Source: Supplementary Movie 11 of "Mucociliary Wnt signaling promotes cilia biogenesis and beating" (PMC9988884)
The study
The authors use Xenopus tropicalis (frog) embryos, whose skin carries multiciliated cells with beating motile cilia, to ask whether Wnt signalling plays a part in the formation and function of motile cilia. Whole-embryo movement on agarose is one of their read-outs of cilia function.

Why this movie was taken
It is the control-buffer condition (label "Co") of a treatment experiment; companion movies show embryos given recombinant WNT3A, or WNT3A plus the Wnt antagonist DKK1. Treatment lasted 2 h. Ten wild-type embryos, about stage 28, were anaesthetised in tricaine, placed on a 1% agarose gel and imaged in one greyscale field, with no fluorescent marker. Coloured dots and lines are manual tracking overlays added in Fiji, one per embryo; colours only separate the tracks, and some colours are used twice. Images were taken once per second, 20 images in all, played at 5 frames per second. No scale bar is given.

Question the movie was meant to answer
How much, if at all, does each anaesthetised control embryo change position over about 20 s, and along what path?

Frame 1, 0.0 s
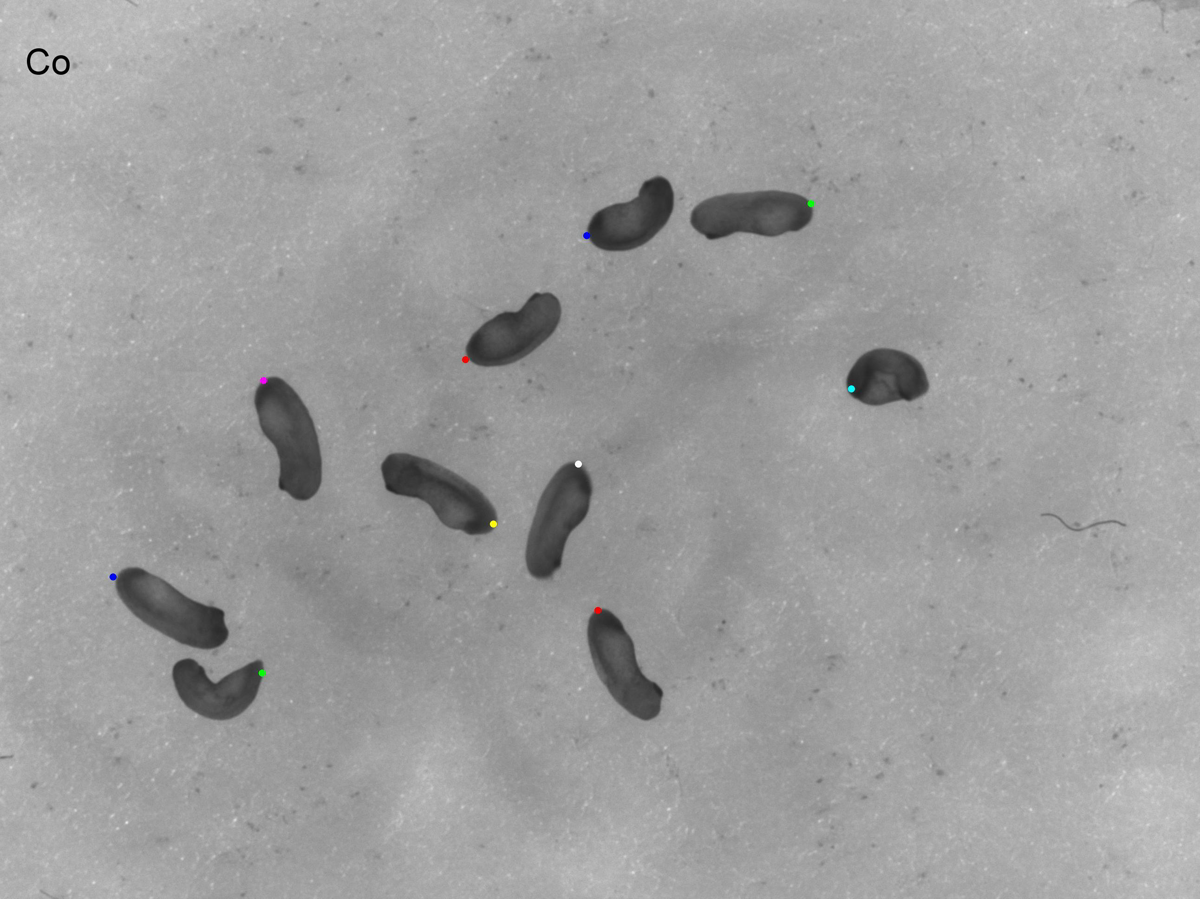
These are ten tailbud frog embryos whose skin works as a ciliary motor. At this stage, multiciliated cells sit scattered among mucus-secreting cells and ionocytes in the epidermis. Each carries many motile cilia that dynein motors bend in repeated strokes. From other work, these cells share a planar orientation, so their combined beating drives fluid roughly from head to tail. The reaction to that flow can make an embryo glide head-first over a smooth surface. Tricaine blocks voltage-gated sodium channels and so silences nerve-driven muscle twitching, but it should leave dynein-driven beating largely intact. Gliding on agarose can therefore report the net thrust of the cilia, together with friction and body shape. These buffer-treated controls set the baseline for asking whether added WNT3A changes that thrust.

The embryos now lie apart, mostly on their flanks, facing different directions, so a shared drift could later be told from self-propulsion. Most are gently curved, while two are strongly bent, which might turn their thrust into rotation. Several show a small dark bump near one end, probably the cement gland under the head, with the tracking dot at the opposite end. Single cilia are not resolved, and only starting points are marked, so movement cannot yet be judged.

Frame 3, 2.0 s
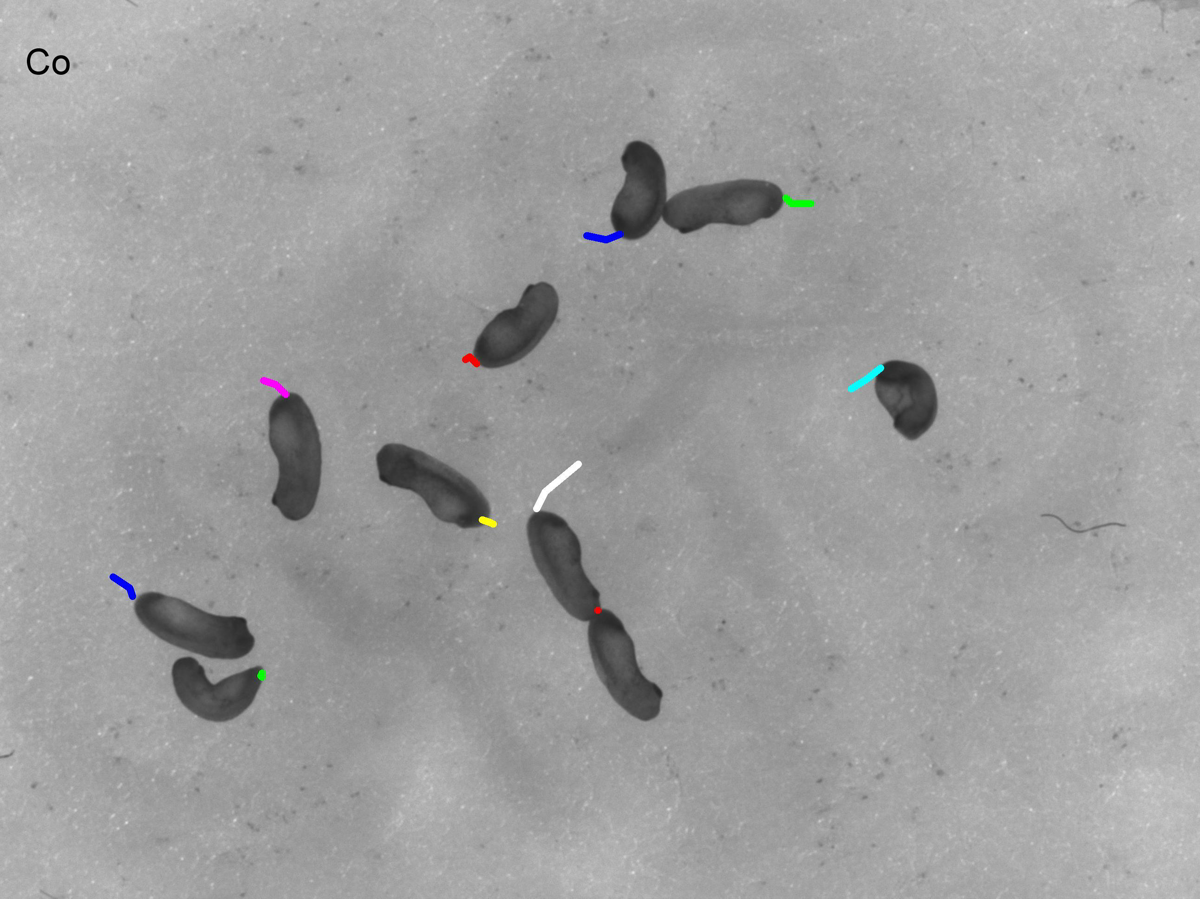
The cilia in the skin are probably already driving most of these embryos across the agarose, because eight of the ten shift, six of them clearly, while their bodies keep the same curve. A muscle twitch would bend the trunk, and a shared current would carry them all one way. Instead they travel in different directions, generally with the cement-gland end leading and the tracked tail following, as expected if head-to-tail flow pushes each embryo forward. The faster gliders cover about a quarter to two-fifths of a body length in 2 s.

Many also turn, nearly all toward the flank edge that carries the cement gland, which is the belly side and also the inside of the body curve. Thrust and drag are probably unequal between back and belly. One strongly bent embryo pivots nearly 70°, but the other turns only about 6°, so curvature alone does not set rotation. A gently curved embryo swings almost 50°, mostly in the first second, until its head meets the tail of a stationary neighbour. That neighbour may be held by friction or have weak thrust. Two upper embryos have also met, so contact may now alter their paths.

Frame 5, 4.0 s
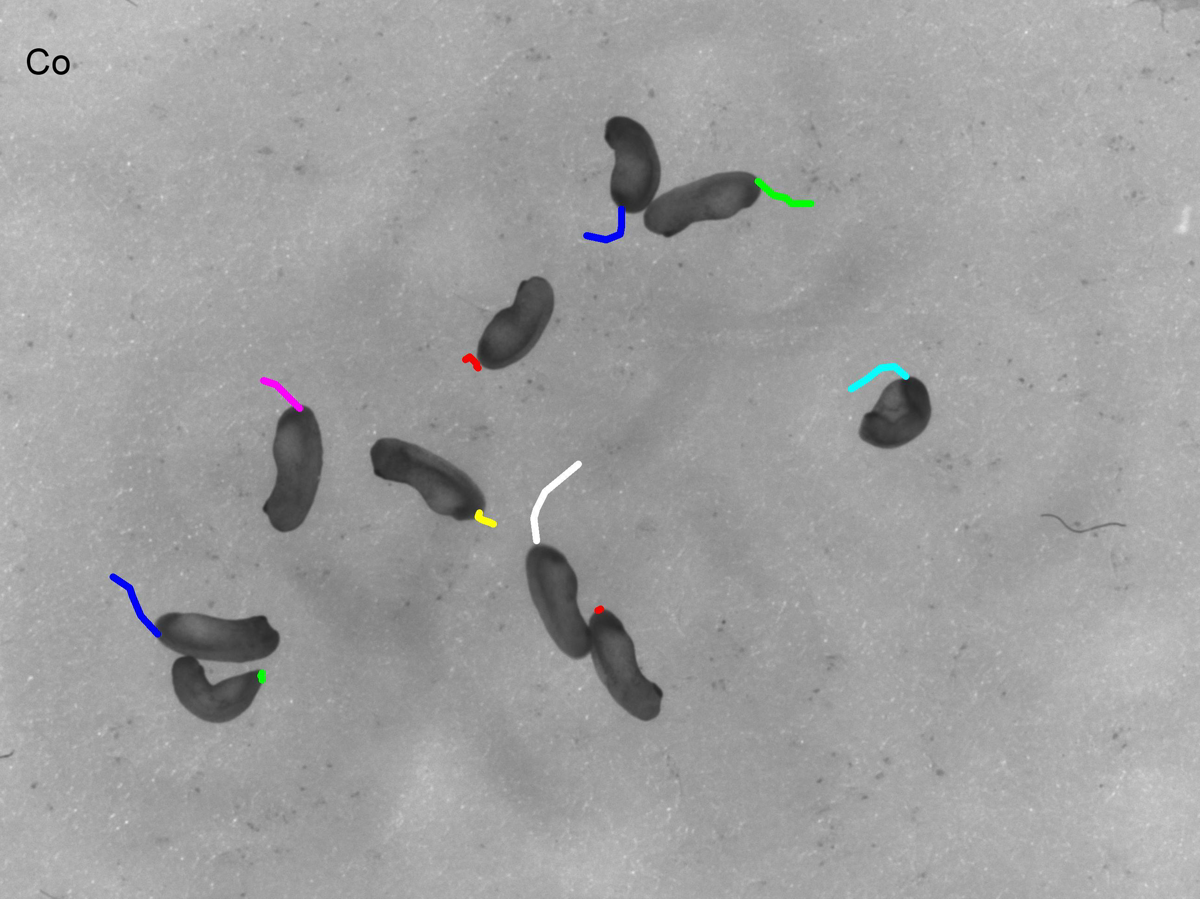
Ciliary thrust probably still drives the embryos, with body shape and contact steering it. The embryo that had swung into its neighbour has its turn checked: the neighbour now lies on the side toward which it was turning, and its heading goes back about 5°. It creeps forward for a second, then moves two to three times as far in the next as its head slips beside the neighbour's tail. Sustained force that resumes past an obstacle fits continuously beating cilia better than a single twitch.

That neighbour does not shift, and the strongly bent embryo that another glider has reached turns only about 4°. Friction or sticky cement-gland mucus may hold them, though such glancing contacts push weakly and low thrust remains possible.

The other strongly bent embryo turns roughly 65° with its curve unchanged, its head leading round the arc, as expected if thrust along a curved body yields torque. The upper pair separate their headings, one advancing head-first while the other passes behind its tail. Two central embryos move only slightly, so these controls vary widely in net propulsion.

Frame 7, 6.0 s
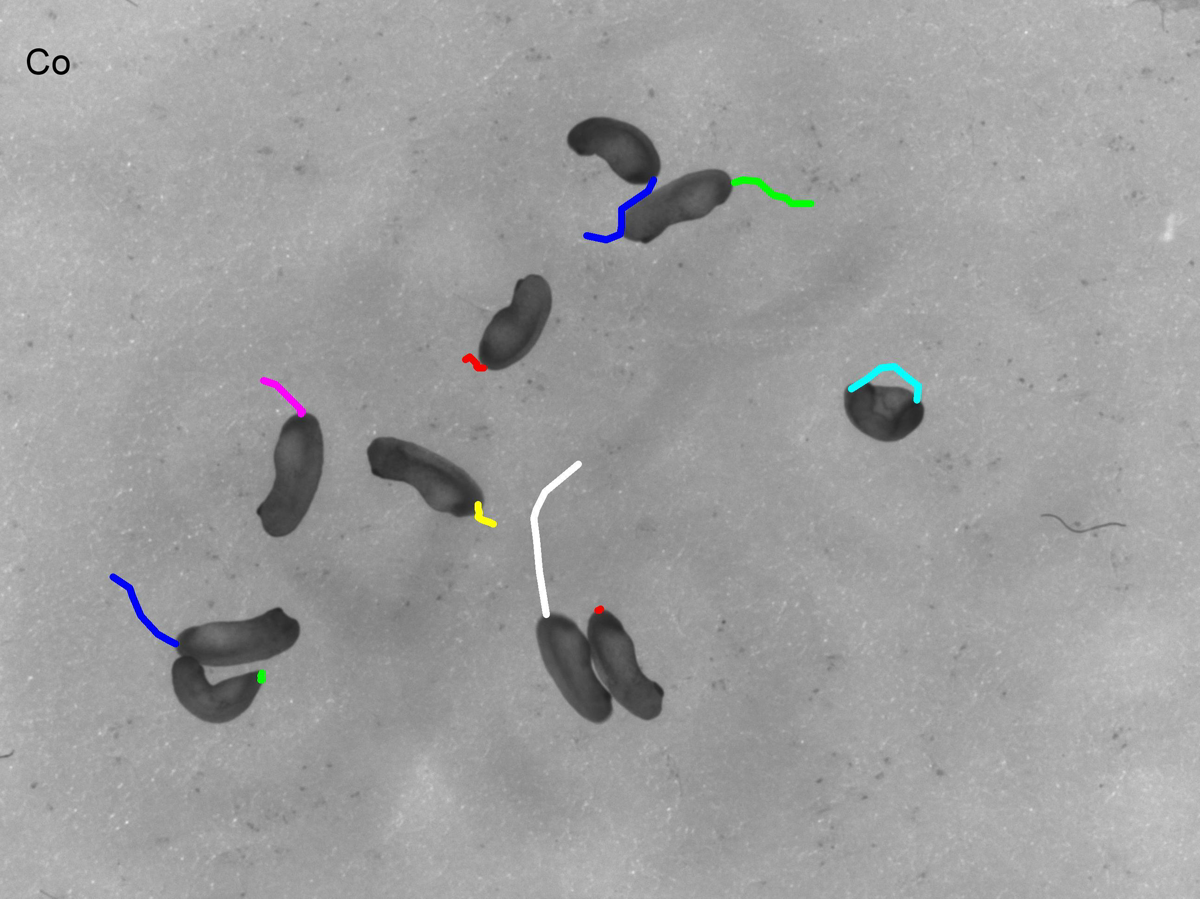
The least hindered embryos keep gliding, which fits sustained ciliary beating. The embryo passing its neighbour advances about 0.6 body length, about a third more in the second second, until the two lie flank to flank. It turns only about 6°, as the neighbour lies along its inner side and probably blocks the turn it made earlier. The neighbour still does not shift, so it is probably held to the agarose; this contact does not separate adhesion from weak cilia.

The mobile, strongly bent embryo turns another 60° or so, and the uppermost embryo swings about 55° the opposite way. Both turn toward the concave, cement-gland side, so head-first thrust along a curved body may produce the torque, although a difference in thrust between back and belly would do the same. Opposite rotations argue against a shared current.

The uppermost embryo's partner glides on beneath its tail. The embryo touching the immobile bent one advances slightly and turns about 15°, also toward its cement-gland side; it turned at much the same rate before they touched, so contact need not be the cause. The leftmost uncrowded embryo has nearly stalled without meeting a neighbour, so local friction or drag probably changes even under steady beating.

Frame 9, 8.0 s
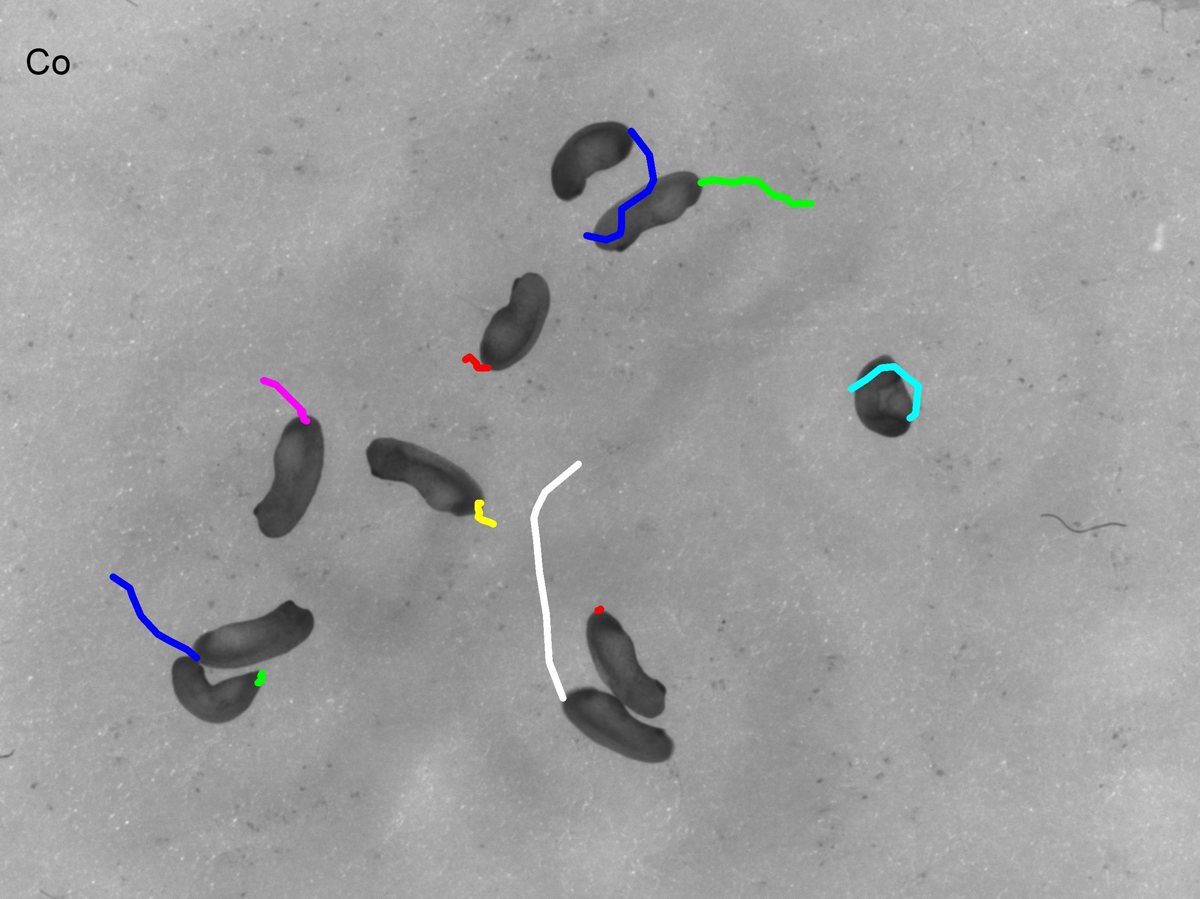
Sustained ciliary thrust probably keeps the mobile embryos gliding, while body form and contact direct that thrust. The strongly bent embryo turns about another 60° with its curve unchanged. That roughly constant rate of 30° per second is hard to attribute to a passing twitch. The uppermost embryo swings about 70° the opposite way, again toward its concave side, and its tail separates from its partner, so that contact is not what turns it. The partner glides on head-first by about a quarter of a body length.

The fastest glider travels about 0.7 body length and veers roughly 30° around its neighbour's head. It had turned the same way before they touched and held its heading while passing along the neighbour's flank, so contact probably blocked its turn and the turn now resumes as its own head moves clear. The neighbour is barely nudged, by about 3°, suggesting a firm hold on the agarose.

The embryo leaving the immobile bent one advances slightly and turns further. The two central embryos and the uncrowded embryo on their left barely move; weak thrust or high friction could explain this.

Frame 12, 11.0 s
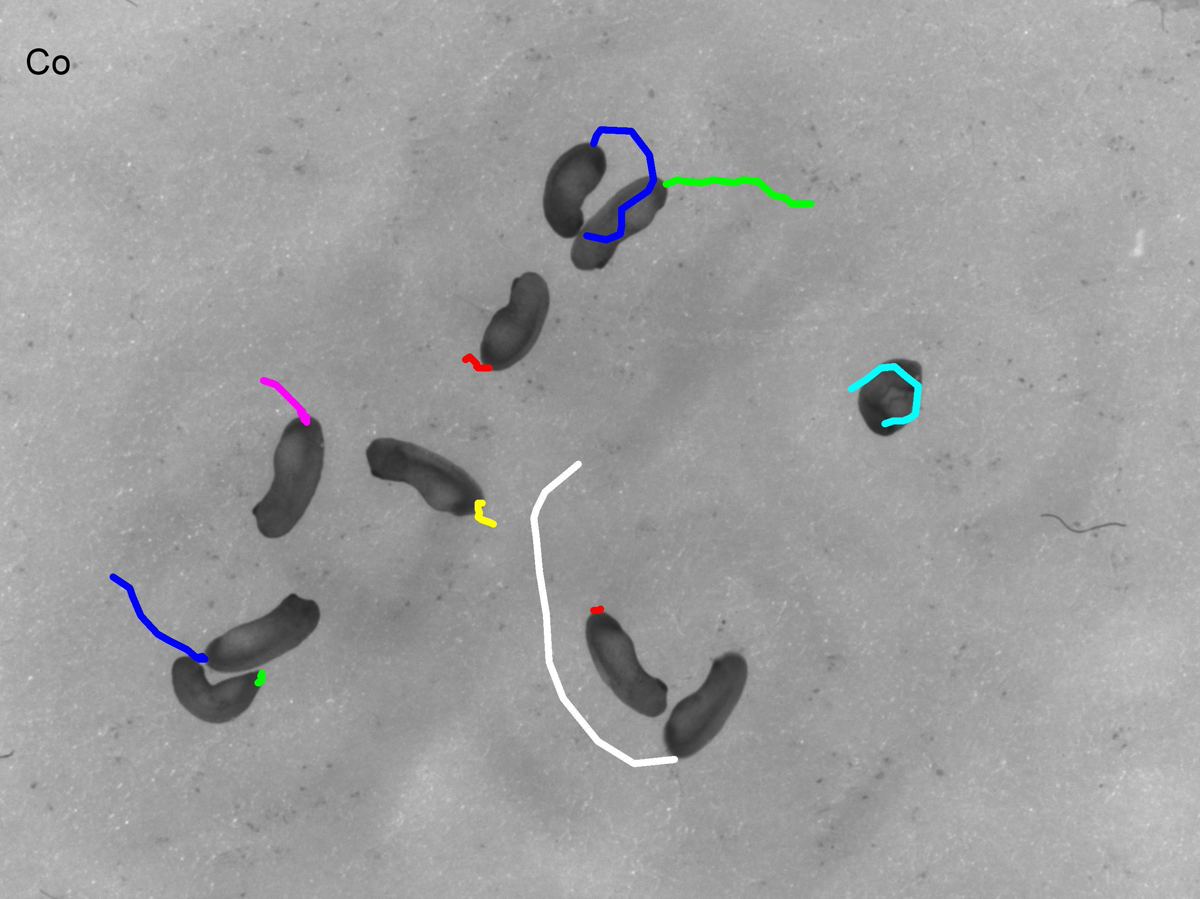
The mobile embryos' cilia probably still push steadily, but turning depends on the path open to each body. The fastest glider moves its tail about 1.1 body lengths in 3 s while swinging more than 80° around its neighbour's head, nearly 30° each second. It turns toward its concave, cement-gland side, and goes on doing so as contact slips back toward its tail and a small gap opens, so its own body form probably sets the turn. The neighbour shifts only marginally.

The uppermost embryo turns about 30°, all within the first second, then stops turning as its head meets its partner's flank, so contact can block rotation. The partner keeps creeping head-first.

The strongly bent embryo keeps nearly its former rate for one second, about 25°, then abruptly slows to 5-8° per second, with its curve unchanged and no neighbour touching it. Local drag may have risen suddenly, as if part of the body caught on the gel, or thrust may have fallen; these frames cannot tell which.

The embryo beside the immobile bent one turns about 10°, while the immobile one, both central embryos and the uncrowded one on their left stay essentially still.

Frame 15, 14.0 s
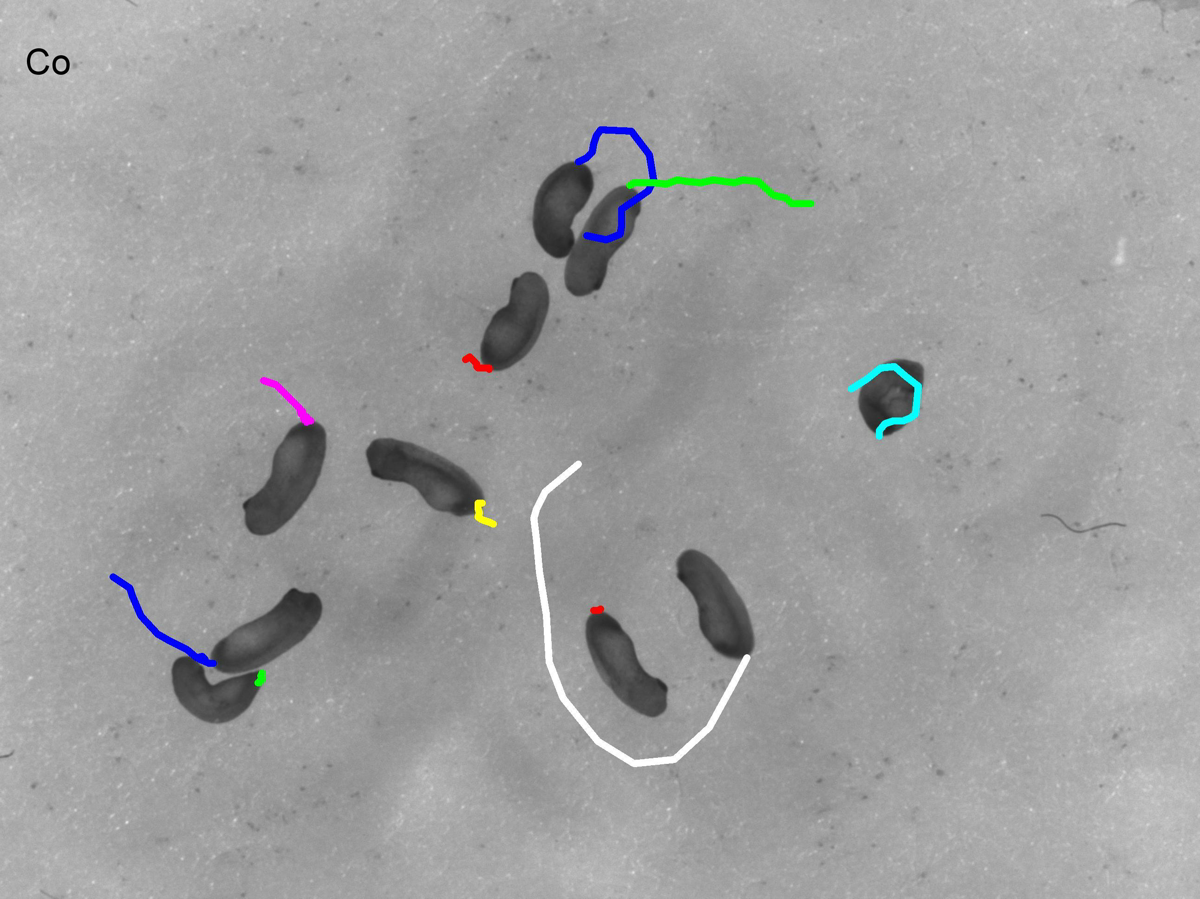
Ciliary thrust probably still drives the fastest glider, and its turning now clearly needs no neighbour. It swings another 60° or so toward its concave side, about 20° per second, while moving away from the other embryo across a widening gap. This supports steering by its gentle curve, although uneven thrust around the body could do the same. Its tail covers about one body length in 3 s, slowing in the last second.

The strongly bent embryo turns only about 3° more and then comes to rest, with its curve unchanged and nothing touching it. Steady beating with rising drag would explain this, but so would weaker thrust.

The uppermost embryo no longer turns much. It slides forward beside its partner, which advances head-first by about a quarter of a body length and turns roughly 15-20°. The leftmost uncrowded embryo, nearly still for several seconds, swings about 8-10° in the last second, consistent with stick-slip friction under continuing thrust. The embryo touching the immobile bent one shifts only slightly, and the others hold still.

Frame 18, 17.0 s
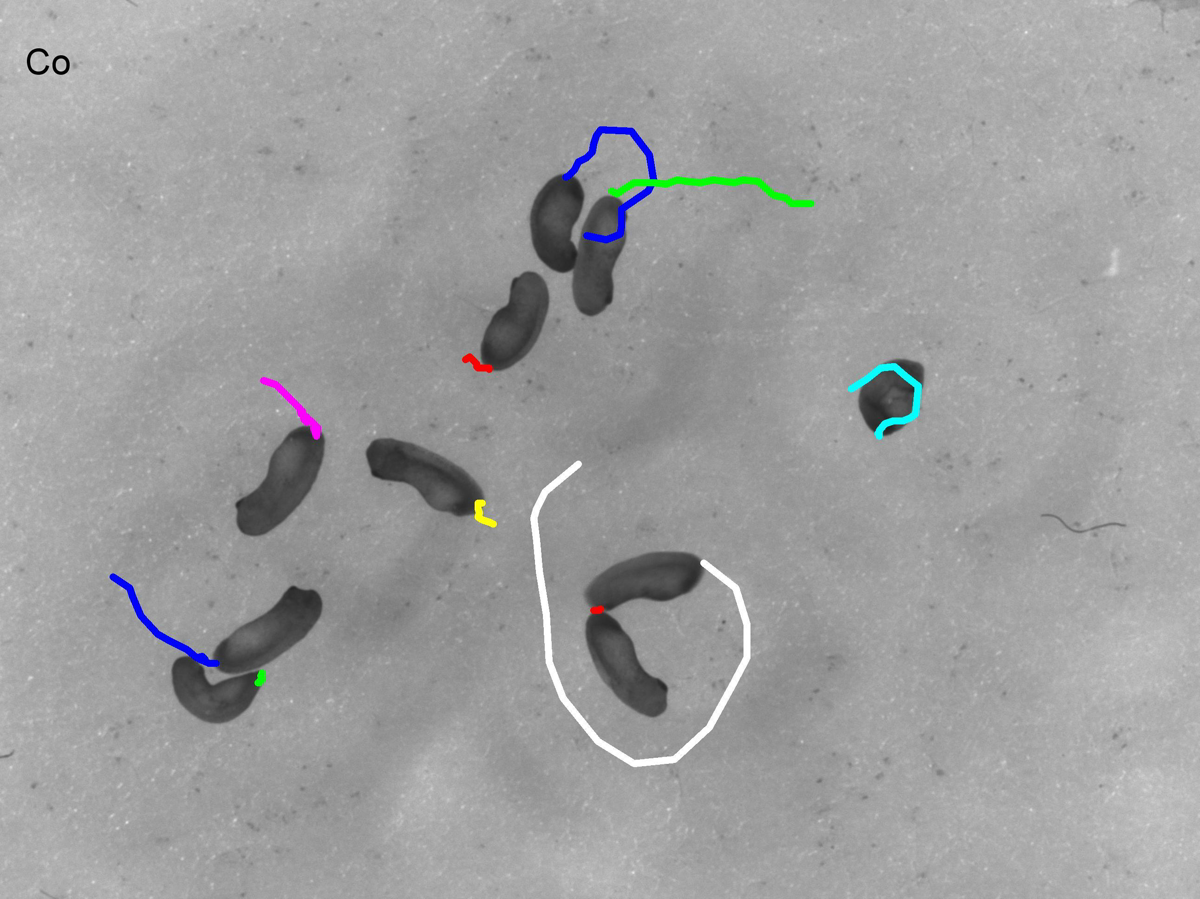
The fastest glider's cilia probably still deliver strong thrust 17 s into the movie. Its tail covers about 0.3 body length each second, picking up slightly over the 3 s, and it turns another 75° or so toward its concave side, at about 20° and then nearly 30° per second. Its slower moment around 14 s therefore does not look like fatigue. With nothing touching it for most of this arc, its curve or uneven thrust must set the turn. It has now circled the stationary neighbour, and its head has returned to that embryo's tail.

The other mobile controls are slower. The upper pair creep head-first by roughly 0.2 body length, and both turn about 13-17° the same way, so flank contact may couple their headings, although this is also the cement-gland side of each. The leftmost uncrowded embryo pivots another 5° or so as it comes to rest, which again suggests stick-slip.

The strongly bent embryo stays stopped. Since the fast glider keeps moving, a local cause, such as adhesion or its own weakened thrust, is likelier than a general loss of beating. The rest barely move.

